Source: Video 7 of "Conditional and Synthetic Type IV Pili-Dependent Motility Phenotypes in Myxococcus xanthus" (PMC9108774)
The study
The authors study genes needed for social (S) motility, the group movement of M. xanthus on surfaces powered by extension and retraction of type IV pili. They compare a parent strain, single mutants in sglS and sglT, and a double mutant, at different temperatures.

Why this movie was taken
It is one of a set of recordings used to track isolated cells and count reversals of direction by hand. The cells are an sglT::Km insertion mutant in the aglB1 background (DK1217), which lacks the other, adventurous (A) motility system. They lie on a 0.5% (soft) agar pad of CTT medium with 2 mM CaCl2 at 24°C. Single panel, transmitted light, 60x oil objective, no fluorescent marker. Frames are about 20 s apart; the printed clock, hard to read, seems to run from about 19 s to about 1 h 1 min. The caption refers to a 30 min movie after 5 h on the pad, but the methods say single mutants were filmed for 1 h once the spot dried, so the prior incubation is unsure. Printed scale bar 50 µm.

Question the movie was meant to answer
Do cells lacking sglT move on soft agar at 24°C, and if so, how, and how often do they reverse?

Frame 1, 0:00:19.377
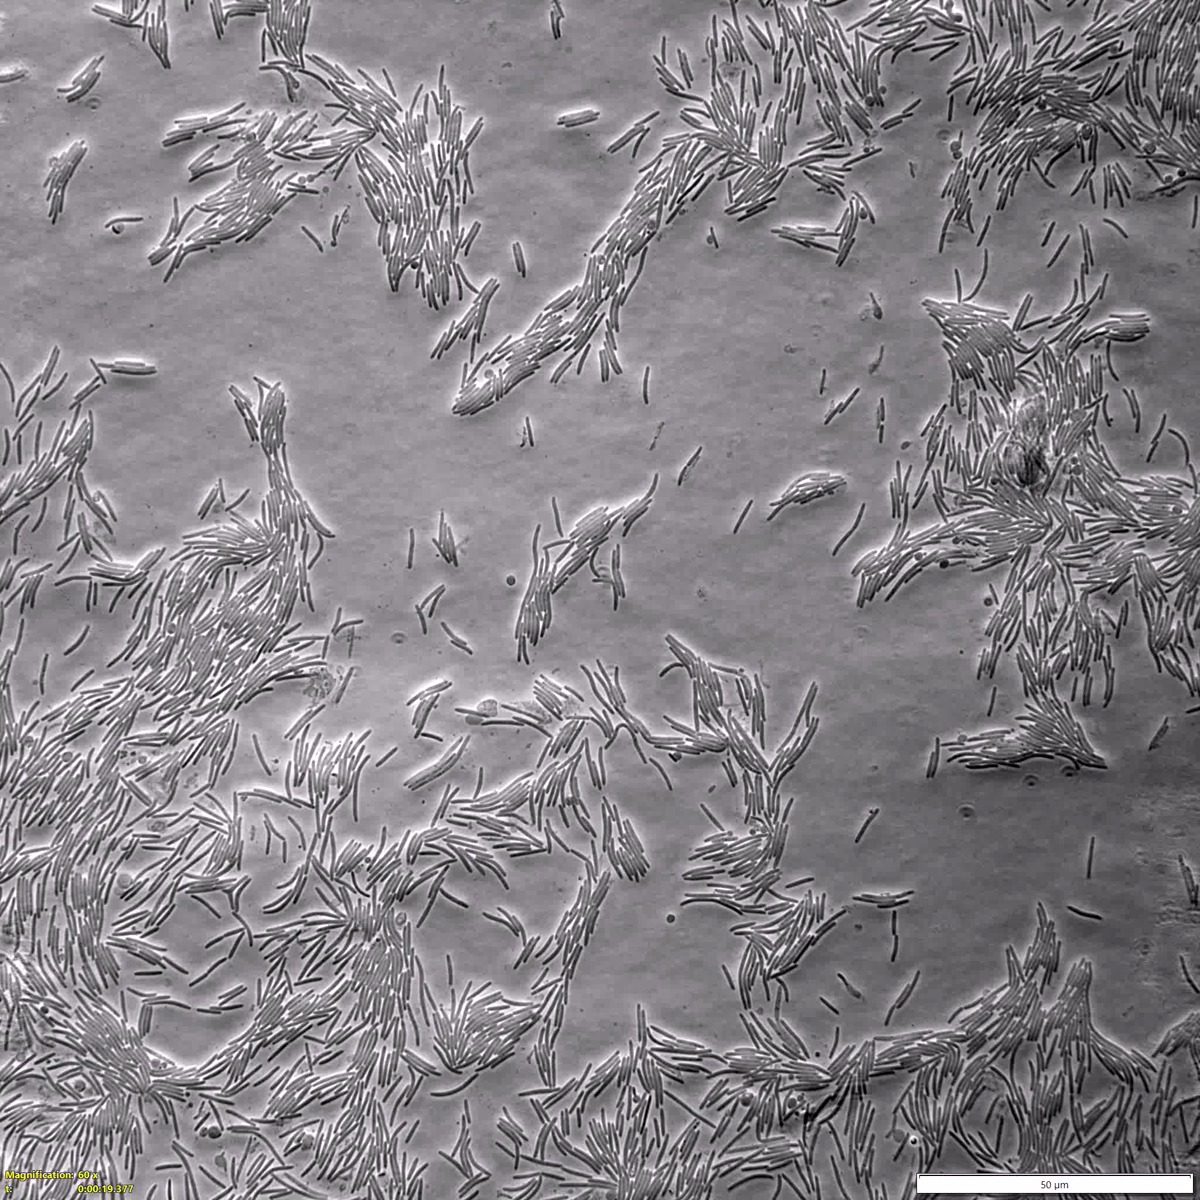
*Myxococcus xanthus* is a flexible rod without flagella that normally travels on surfaces with two engines. The aglB1 background lacks A motility, the gliding that lets single cells move, so active travel here should depend on type IV pili. In other work, pili extend from the leading pole, attach to the substrate or to exopolysaccharide on neighbouring cells, and retract under PilT power, pulling the cell forward. This S motility usually works best in groups on soft, wet agar. Cells reverse by switching which pole carries active pili, a switch tuned by the Frz pathway. The experiment asks whether that machinery still moves cells, and reverses them, when sglT is disrupted.

The cells, roughly 5–7 µm long, lie mostly in a single layer. Many are packed side by side in rafts and branching streams, some tapering to narrow tips, while a minority sit alone or in pairs on open agar. Such alignment fits cohesive, possibly motile groups, but drying of the spot, capillary forces, or growth and division could probably also produce it. One frame therefore cannot show motility. The most informative cells will be the isolated ones: displacement along their long axis, independent of their neighbours, would separate active pulling from drift or passive pushing.

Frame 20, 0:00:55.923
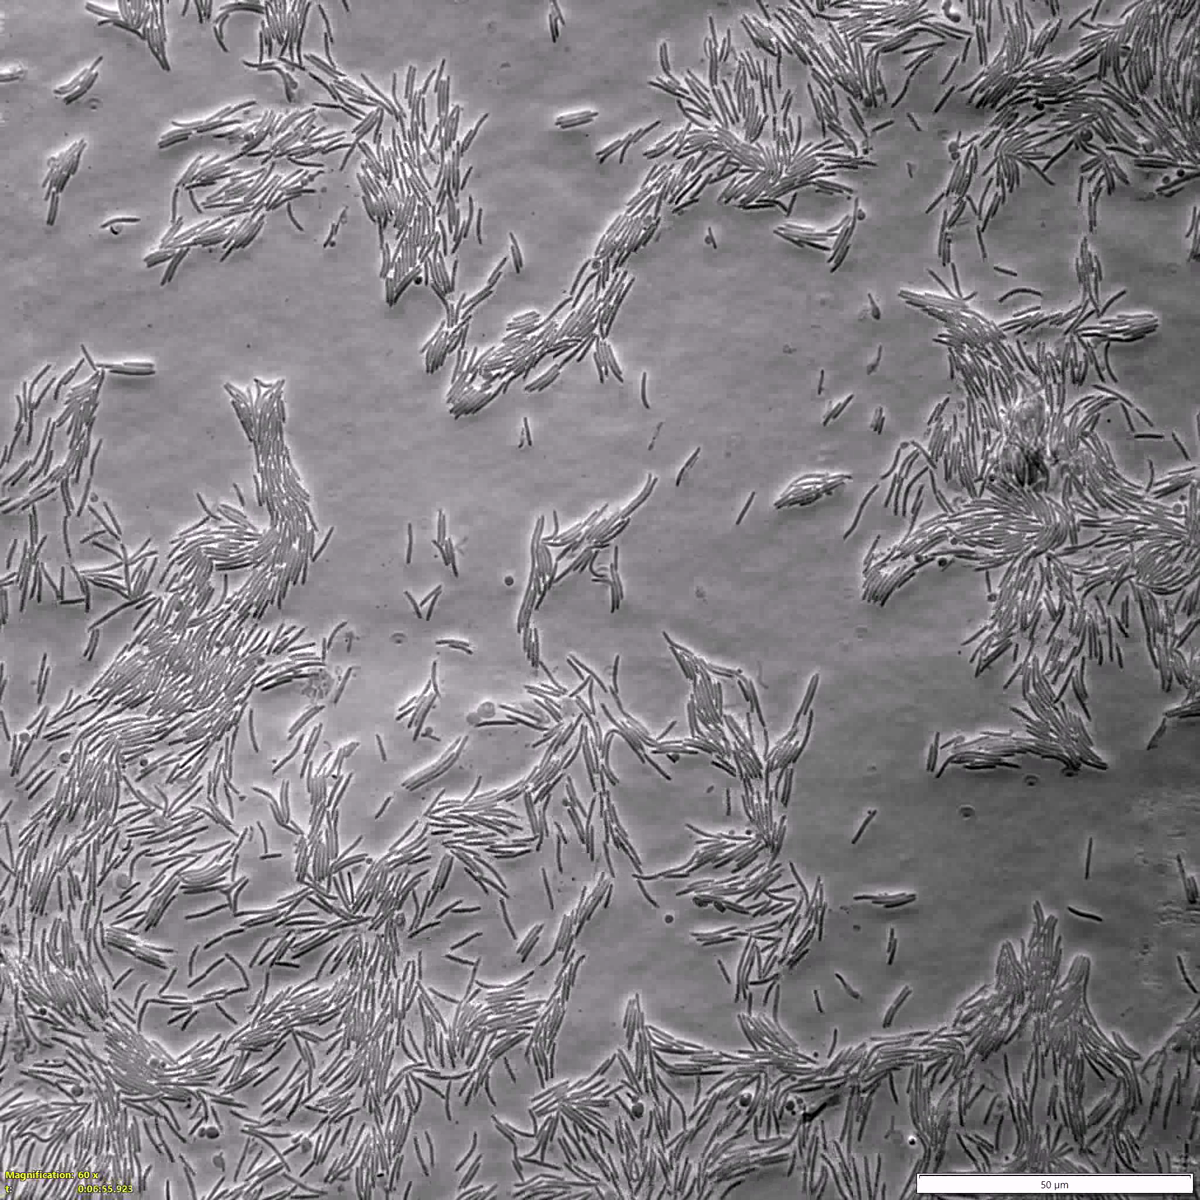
The sglT mutant cells are moving, and mainly where they have close neighbours. Over about 6.6 min (the printed clock reads 0:06:55.923), cells within the streams change neighbours. The crowded network loosens in some places and packs tightly in others, a loose raft narrows into a stream joining the network below, and a small cluster closes up to the tip of the long raft. Most lone cells and pairs on open agar stay within about a cell length of where they were, though a few pivot or shift.

Drift should have carried those isolated cells too, and growth is far too slow, so active pulling is the better explanation. Without A motility, the likely engine is type IV pili, probably gripping exopolysaccharide on neighbours. A lone rod near the tip of the large group across the gap slides about 4 µm along its own axis without visibly touching another cell, so pili may work across short gaps.

A cell beside a bundle low in the network slides about 2 µm, then goes back past its start by over 3 µm without turning round. This fits a reversal, which in other work moves the active pili to the opposite pole (PMC7519303), but a tug from a neighbour could look the same.

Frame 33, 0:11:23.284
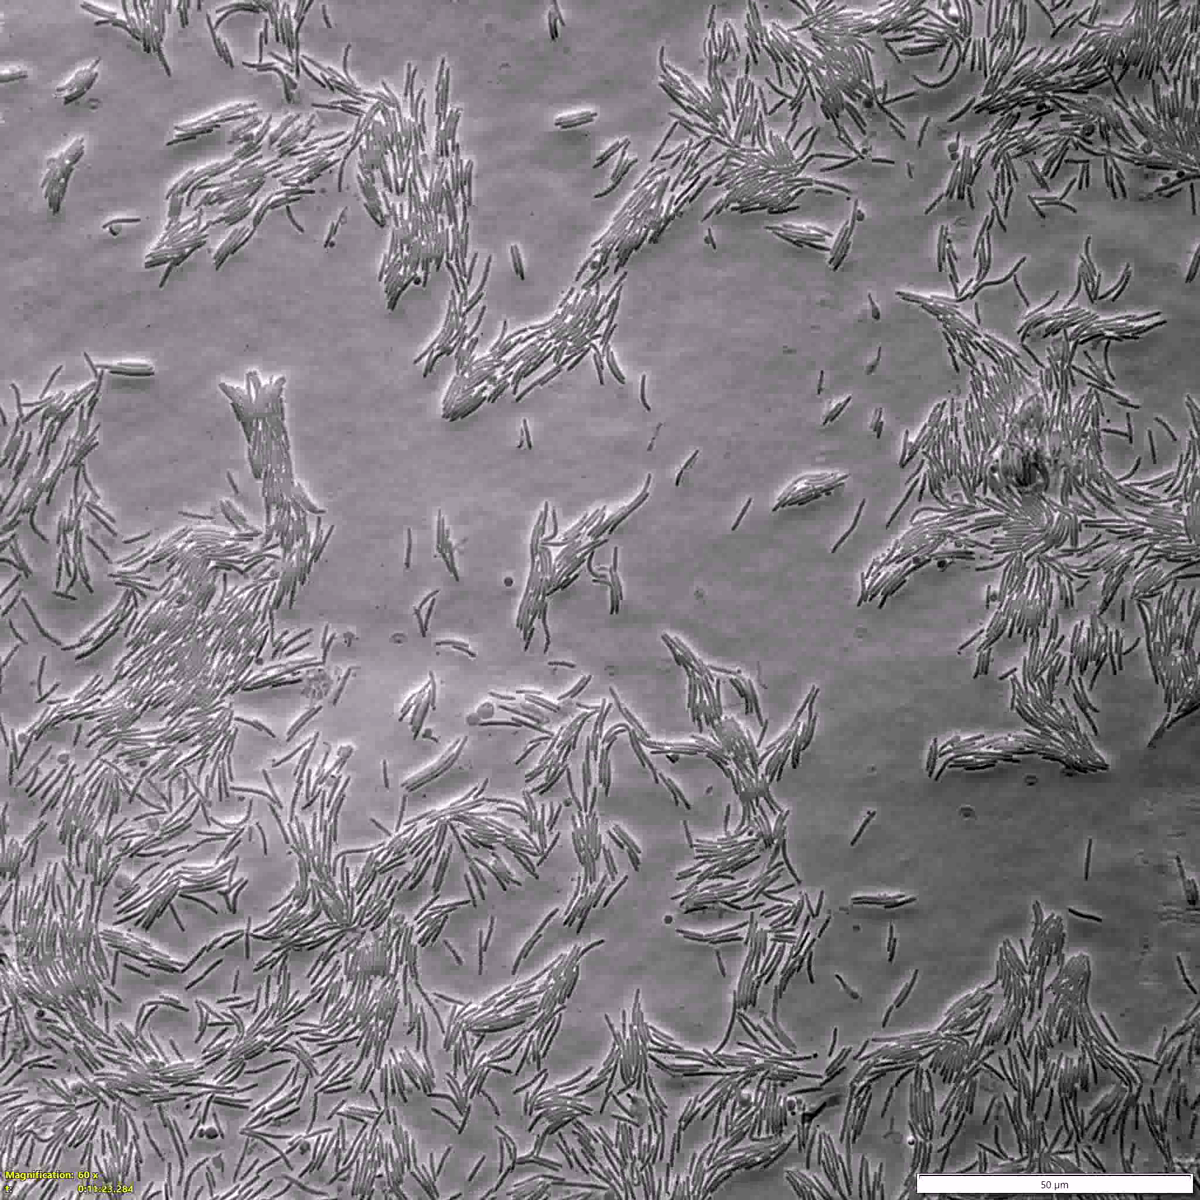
The sglT mutant cells keep remodelling their groups without spreading. Over about 4.5 min (by the printed clock), cells in the crowded network slide past each other and change partners gradually: bundles splay into fans, and a loose raft gathers to a new tapered tip. Contacts also break, as the small central island draws back its tail and separates from the network below. One V-shaped group on open agar swings its arms closer late in the interval.

Individual cells in the gaps change direction visibly. The lone rod near the tip of the large group across the gap slides back about 4 µm along its own axis within about 1.5 min, returning almost exactly to where it set out. That could be a polarity reversal, or recoil when a pilus or slime tether lets go. A shorter cell in the gap above the hub shuttles several micrometres each way, changing direction at least twice, which a single recoil would not explain.

Most other lone cells and pairs barely move, and several exposed raft tips shift less than a cell length. Pili pulling on neighbours probably drive most of the movement, though some cells are surely towed. Frequent changes of direction would help explain lively exchange with little net advance.

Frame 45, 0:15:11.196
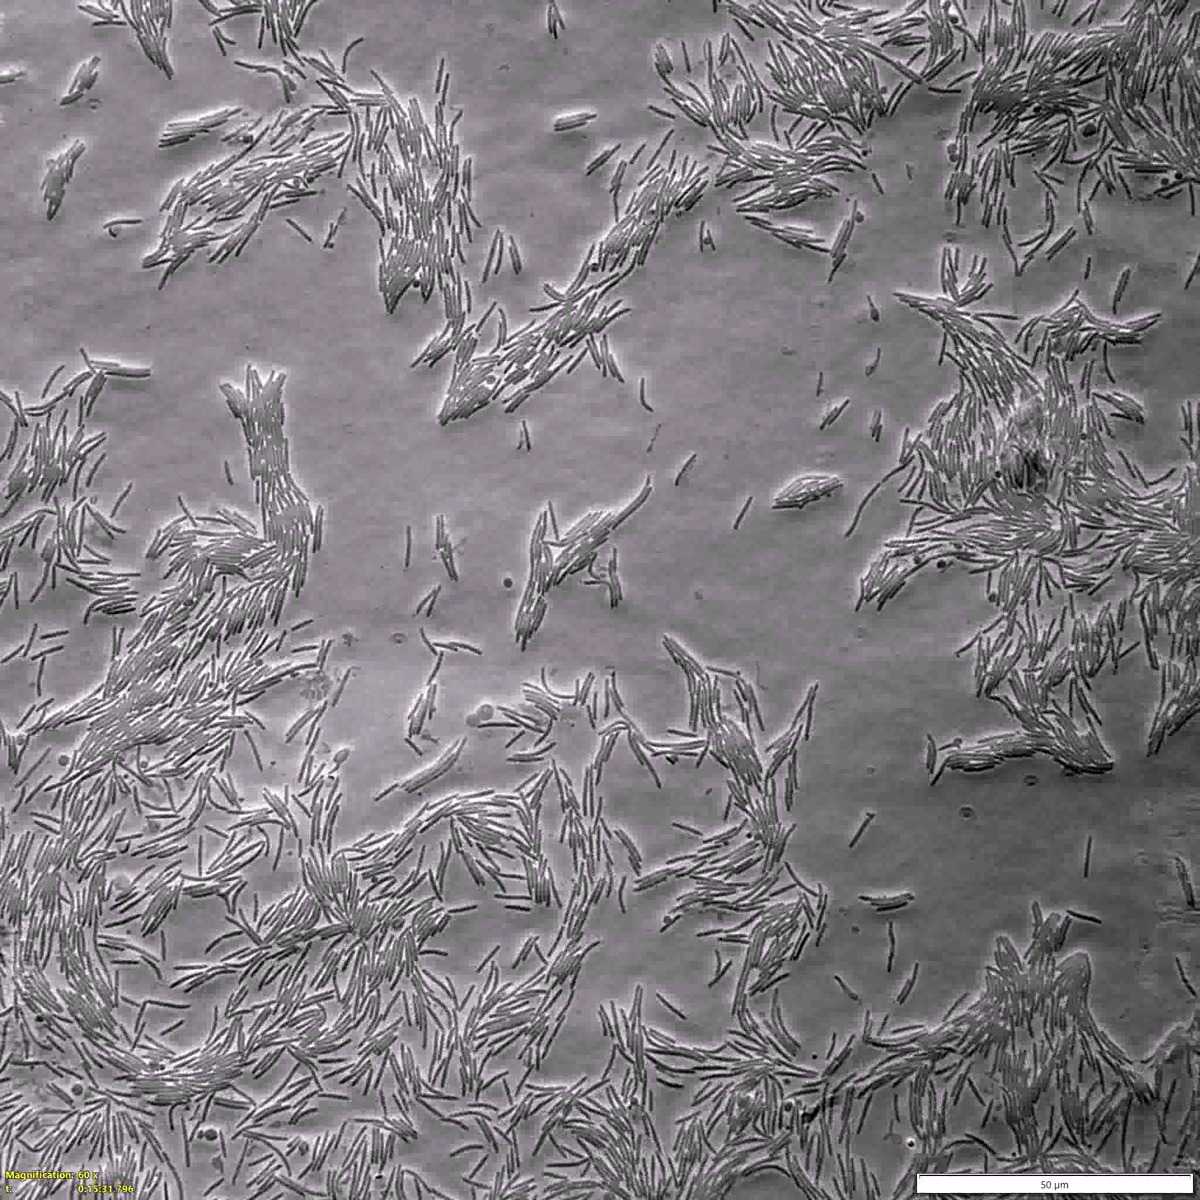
The sglT mutant cells are still exchanging neighbours vigorously, and in the crowd this now builds connected streams. Over about 4 min, scattered cells and short bundles along the network's lower side align into a curved stream, while the dense bundle that fed into the central hub disperses. The broad raft above splits into narrower parallel bands, and a long stream elsewhere pulls apart from its upper cluster, so joining and separation proceed together.

Nearby partners also matter on open agar. A lone pair beside a raft gains close neighbours, probably cells that left that raft, and one arm of a small V-shaped group shifts to touch the cell next to it. Fully isolated clusters a few cell lengths away hardly move. These short hops across bare agar fit pili reaching and pulling on nearby cells or their exopolysaccharide, though pili cannot be seen and some cells may be towed.

A short cell that has just touched the arched stream feeding the hub backs away from it by about 4 µm along its own axis over 2–3 min. Contact therefore does not always hold a cell, and it can retreat without turning round. Group margins still gain little ground.

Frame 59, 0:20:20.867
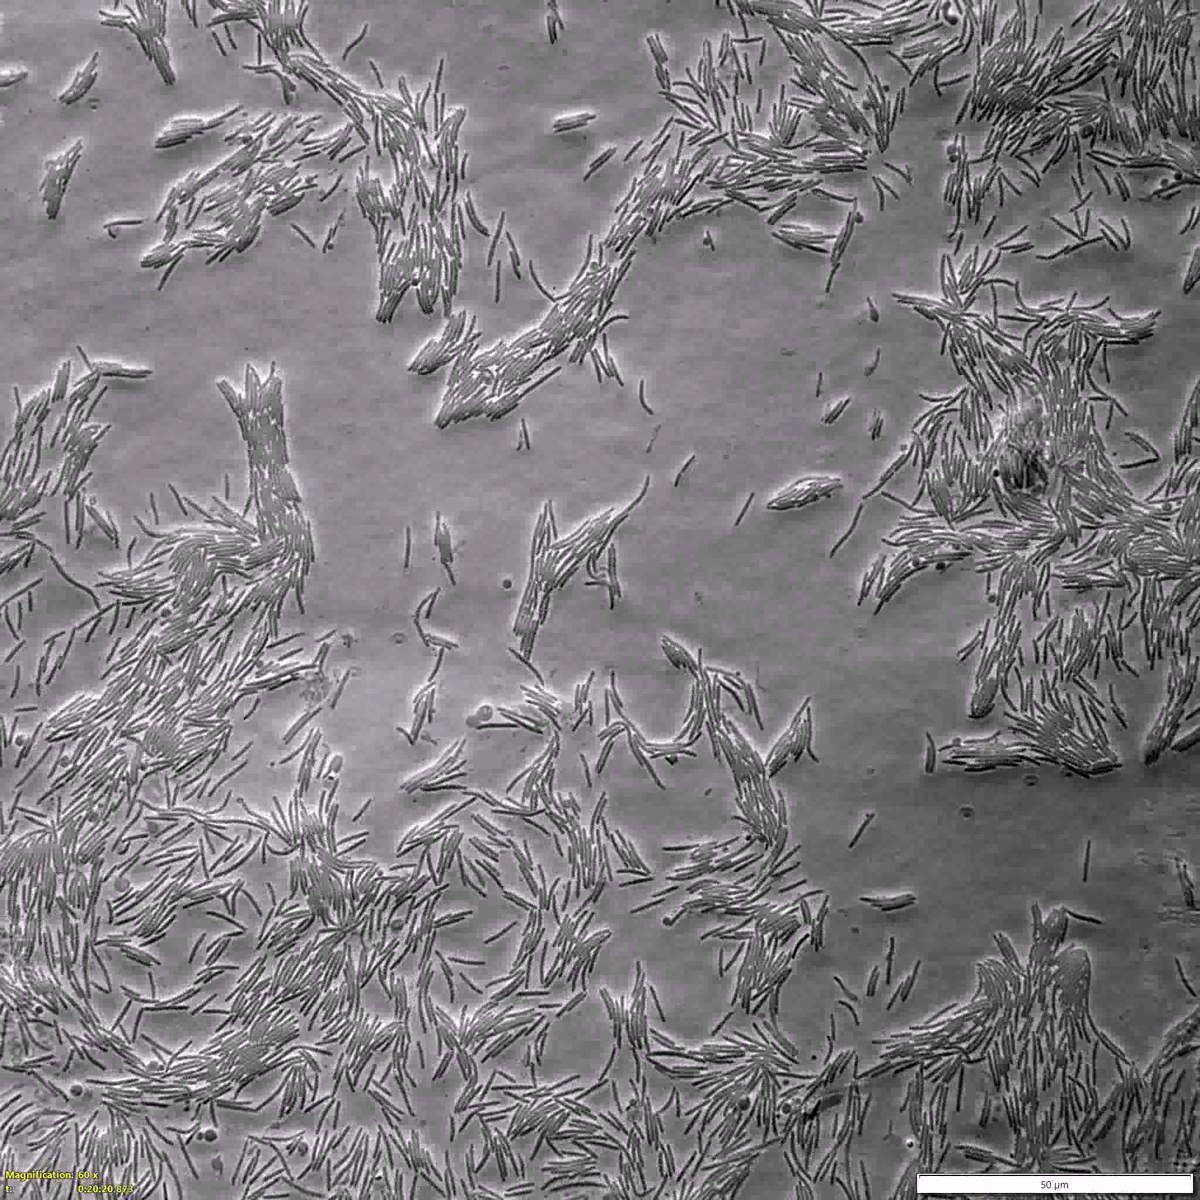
The sglT mutant cells keep dismantling and rebuilding their streams, so the structures of the previous interval prove temporary. Over about 5 min, the curved stream along the network's lower side thins and breaks up, as does the arched stream feeding the hub, while cells pack into new bundles below the hub. The hub itself persists as its members rearrange, consistent with cells being held by contact but free to slide past one another.

Elsewhere, two upper rafts lose their bridge, leaving a small cluster beside one tip, while the other end of that raft merges more fully with the neighbouring group. The short bundle above the network acquires more close neighbours and splays, yet well-isolated cells and clusters still hardly move.

In an open hole of the network beside the hub, one cell slides about 4 µm in a minute, then backs the way it came, moving almost 11 µm in about 2 min with the other pole in front. A reversal of pilus polarity is the likeliest reading, since the second run goes well past the start and no neighbour visibly carries it. Such reversals, with changing pull directions, probably help explain why streams do not last.

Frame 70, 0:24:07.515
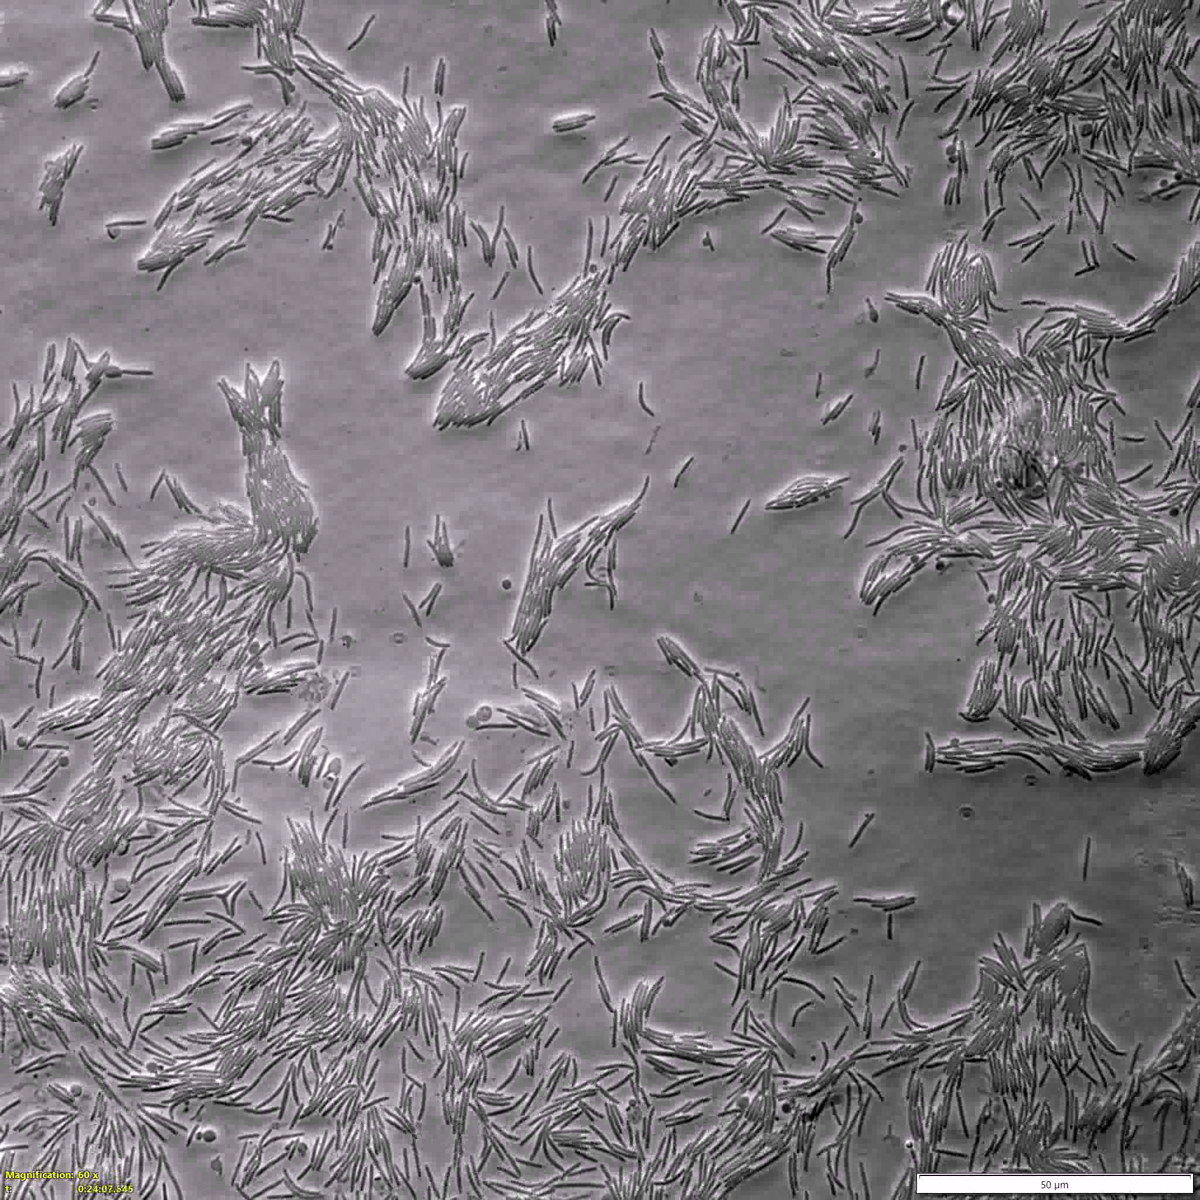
The sglT mutant cells now close gaps between groups by lining up into bridges, while other links fail. Over just under 4 min, cells along the lower margin of the large group opposite the network align into a stream that reaches the neighbouring cluster, and a second stream forms along its upper side. A short file of cells reconnects the small cluster to the upper raft, so the bridge lost earlier was not a permanent break. Meanwhile, the long diagonal raft thins almost to separation at its neck.

At the hub, members pack into a dense, brush-like bundle as the thin string of cells tethering its flank swings and then disappears. Pulling by neighbours could both compact a bundle and strain a tether, though the cells may simply have moved off.

Well-isolated cells still stay put, so the bridges probably depend on pili gripping nearby cells or their exopolysaccharide. Just above the hub, a short cell with neighbours on several sides advances about 4 µm, backs up about 2 µm and advances again by 4–5 µm within about 3 min. Cells in the gaps thus change direction within a minute or two, by reversing or by being pulled from different sides.

